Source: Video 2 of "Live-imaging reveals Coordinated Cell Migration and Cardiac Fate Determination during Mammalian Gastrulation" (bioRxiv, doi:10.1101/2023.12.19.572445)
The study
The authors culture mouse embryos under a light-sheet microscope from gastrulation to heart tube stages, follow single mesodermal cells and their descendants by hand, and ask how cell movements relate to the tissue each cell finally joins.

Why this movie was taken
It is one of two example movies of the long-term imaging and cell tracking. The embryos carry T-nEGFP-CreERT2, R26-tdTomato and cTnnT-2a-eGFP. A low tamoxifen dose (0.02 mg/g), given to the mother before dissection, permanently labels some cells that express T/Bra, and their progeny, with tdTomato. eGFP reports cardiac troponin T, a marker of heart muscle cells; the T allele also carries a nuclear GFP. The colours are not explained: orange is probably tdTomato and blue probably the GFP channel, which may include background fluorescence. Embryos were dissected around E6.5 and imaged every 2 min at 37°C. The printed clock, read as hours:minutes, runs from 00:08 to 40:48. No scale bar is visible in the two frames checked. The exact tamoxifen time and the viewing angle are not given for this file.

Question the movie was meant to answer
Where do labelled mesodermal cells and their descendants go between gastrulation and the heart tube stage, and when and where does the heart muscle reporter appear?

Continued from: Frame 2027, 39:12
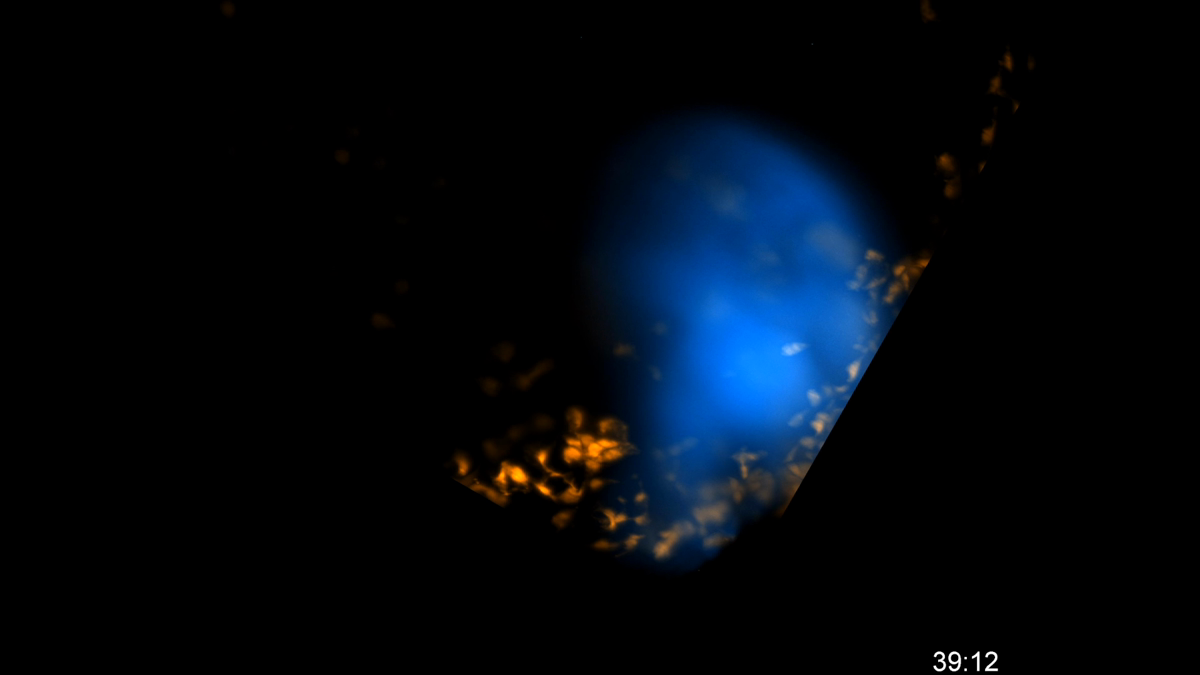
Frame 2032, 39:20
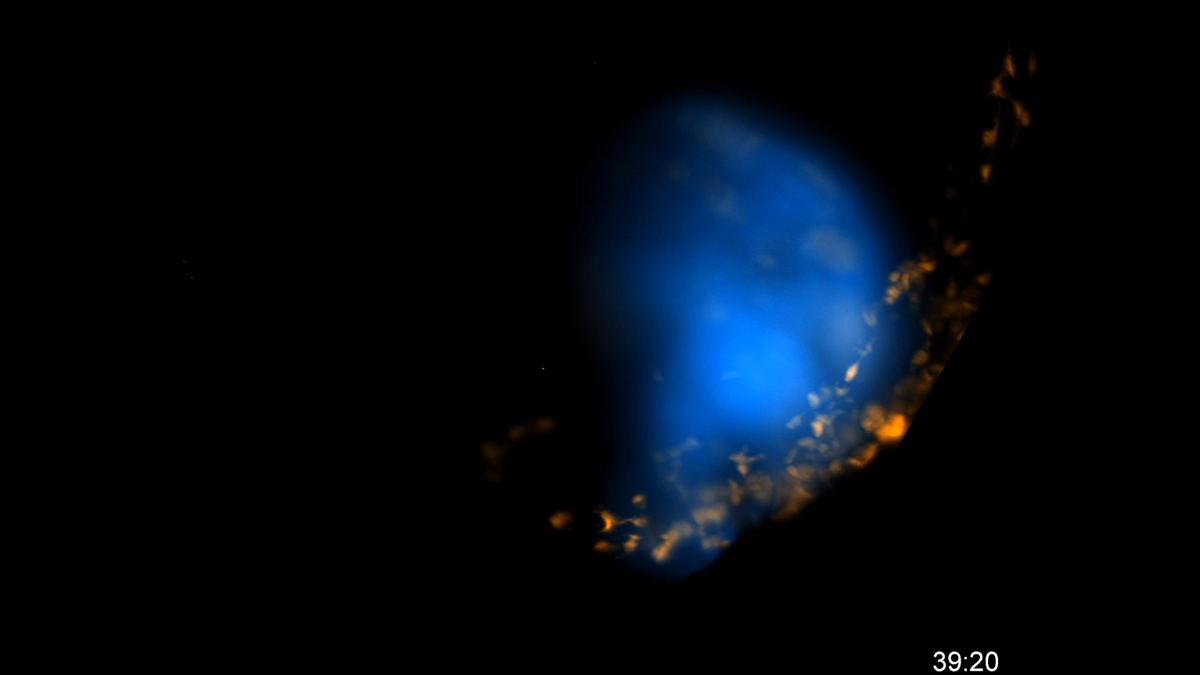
The heart-forming region itself barely changes over these eight minutes: the cTnnT core and the cells on its distal border keep their places. Instead, the imaged volume shifts between 39:16 and 39:20, erasing the straight cut and exposing a different set of tdTomato cells.

The exposed outer border shows more of the tissue arrangement. A thin file of small, often spindle-shaped cells follows the heart's flank, and outside it runs a second band of labelled cells, with a sparsely labelled gap between them toward the proximal side. This could be heart-associated mesoderm facing the outer wall of a forming pericardial cavity, but the bands may simply lie at different depths.

The bright cell over the core and the dense posterior clump vanish together while the cTnnT glow persists. That cell therefore probably lay in a separate layer, and its overlap with the core is not evidence that it was heart muscle. Blurred labelled patches that remain within the dome may be deeper relatives, but their cTnnT expression cannot be resolved.

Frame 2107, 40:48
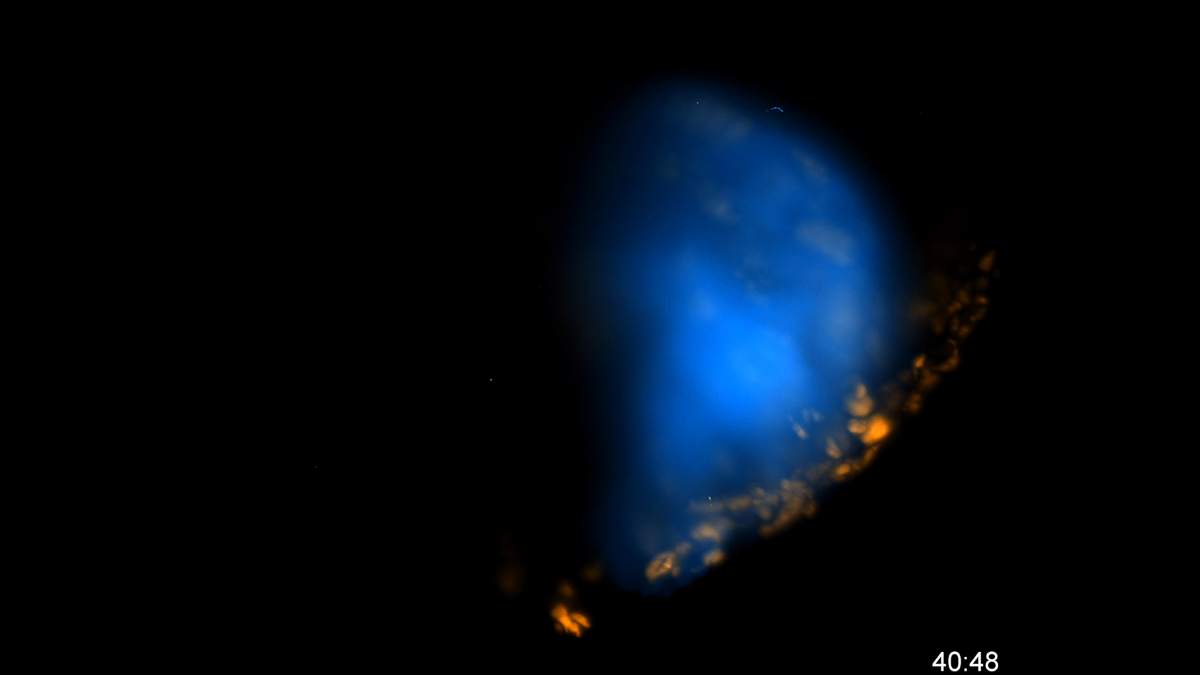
The heart region ends the recording with a broad, stable cTnnT domain and shows no clear new step of morphogenesis. The domain's slight lengthening appears by 39:36, together with a shift in imaged depth, so it is not good evidence for growth.

The inner file of cells on the heart's flank disappears by then, while the outer band stays. They probably lie at different depths, which weakens my suggestion that the gap between them was a pericardial cavity. A distal strand appears from 39:50 and is gone by 40:38, as the straight border cut comes and goes, so it is not evidence of migration. The remaining border cells largely keep their places.

Pale tdTomato patches within the dome persist throughout. They may be blurred descendants of T-expressing cells in heart tissue, but cTnnT cannot be assigned to them. The movie supports differentiation in anterior mesoderm near the extraembryonic border; a closed tube and beating remain unresolved.

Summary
The embryo makes mesoderm by releasing T/Bra-expressing cells from the primitive streak; tamoxifen marks some of them, and their descendants keep tdTomato. A few dozen labelled cells at 00:08 become a broad mesodermal wing, an anterior group and an extraembryonic mesh by 16:56, through migration and division, with cells entering view or gaining tdTomato probably adding to the count. Wing cells round up, divide, then regain processes and often part. Meanwhile T-nEGFP outlines a probable streak by 10:18, a node by 13:06 and a midline file running anteriorly; the streak signal fades from about 15:00 while the node stays bright.

Faint, cell-sized GFP-channel patches appear beside the anterior bulge at about 17:35. They become a coherent domain by 22:32, when tdTomato cells within it are brighter in GFP than chance overlap predicts, fitting cTnnT expression in a cardiac crescent. The domain changes little in size from about 25:00 to 29:40. Then it notches, bends into a C and advances proximally as a diffuse dome, roughly tripling its projected area by 40:40. Crescent folding and bulging toward a heart tube would fit, and a similar dome rises in another embryo filmed from the front, but growth, turning and shifts in imaged depth contribute, and no closed tube or beating is resolved.

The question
The movie answers this partly. Labelled mesoderm populates the anterior border, lateral wing and extraembryonic region (05:16 to 16:56), while one posterior group remains near the proximal streak through 23:50. The heart reporter probably appears from about 17:35 in anterior mesoderm beside the extraembryonic border, and is convincing from 22:32 to 23:50. Some T-lineage cells probably become heart muscle, because labelled cells stand out in GFP at 22:32 to 23:10. After about 30:30 labelled cells over the heart no longer do, and at 35:20 and 39:20 they vanish while the cTnnT glow persists, so most of those lie in another layer. Final fates of individual cells cannot be read from these frames, because no track links a starting cell to the 40:48 heart. That needs the three-dimensional tracks.

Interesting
1. Families disperse differently. Two neighbouring posterior cells each divide by 06:52 and again around 16:10 to 17:05, a cycle of about nine to ten and a half hours, and their progeny stay together, whereas anterior sisters part within hours. Local adhesion or streak signals may retain the posterior cells. I am fairly confident of the contrast, but the two founders start in a touching group of three and are not shown to be sisters. Clonal tracking with E-cadherin imaging, then transplantation between regions, could test it.

2. Cell routes may be reversible. One cell leaves the crescent's surroundings, contacts a group near the midline at 28:56 and packs against the compact row beside the heart by 31:40. Position may therefore commit cells late. My confidence is moderate, since identity could be confused. Three-dimensional tracking with photoconversion and later fate markers would test this.

3. Anterior mesoderm forms a nearly closed ring at 16:56, which opens, shrinks into a compact clump by about 19:00 and strings out beside the spreading cTnnT domain by 20:48. That favours passing condensation of future crescent cells over a vessel or cavity wall, though chance packing remains possible. My confidence in its function is low. A membrane marker with a Flk1 (Kdr) reporter and lumen dye would help.

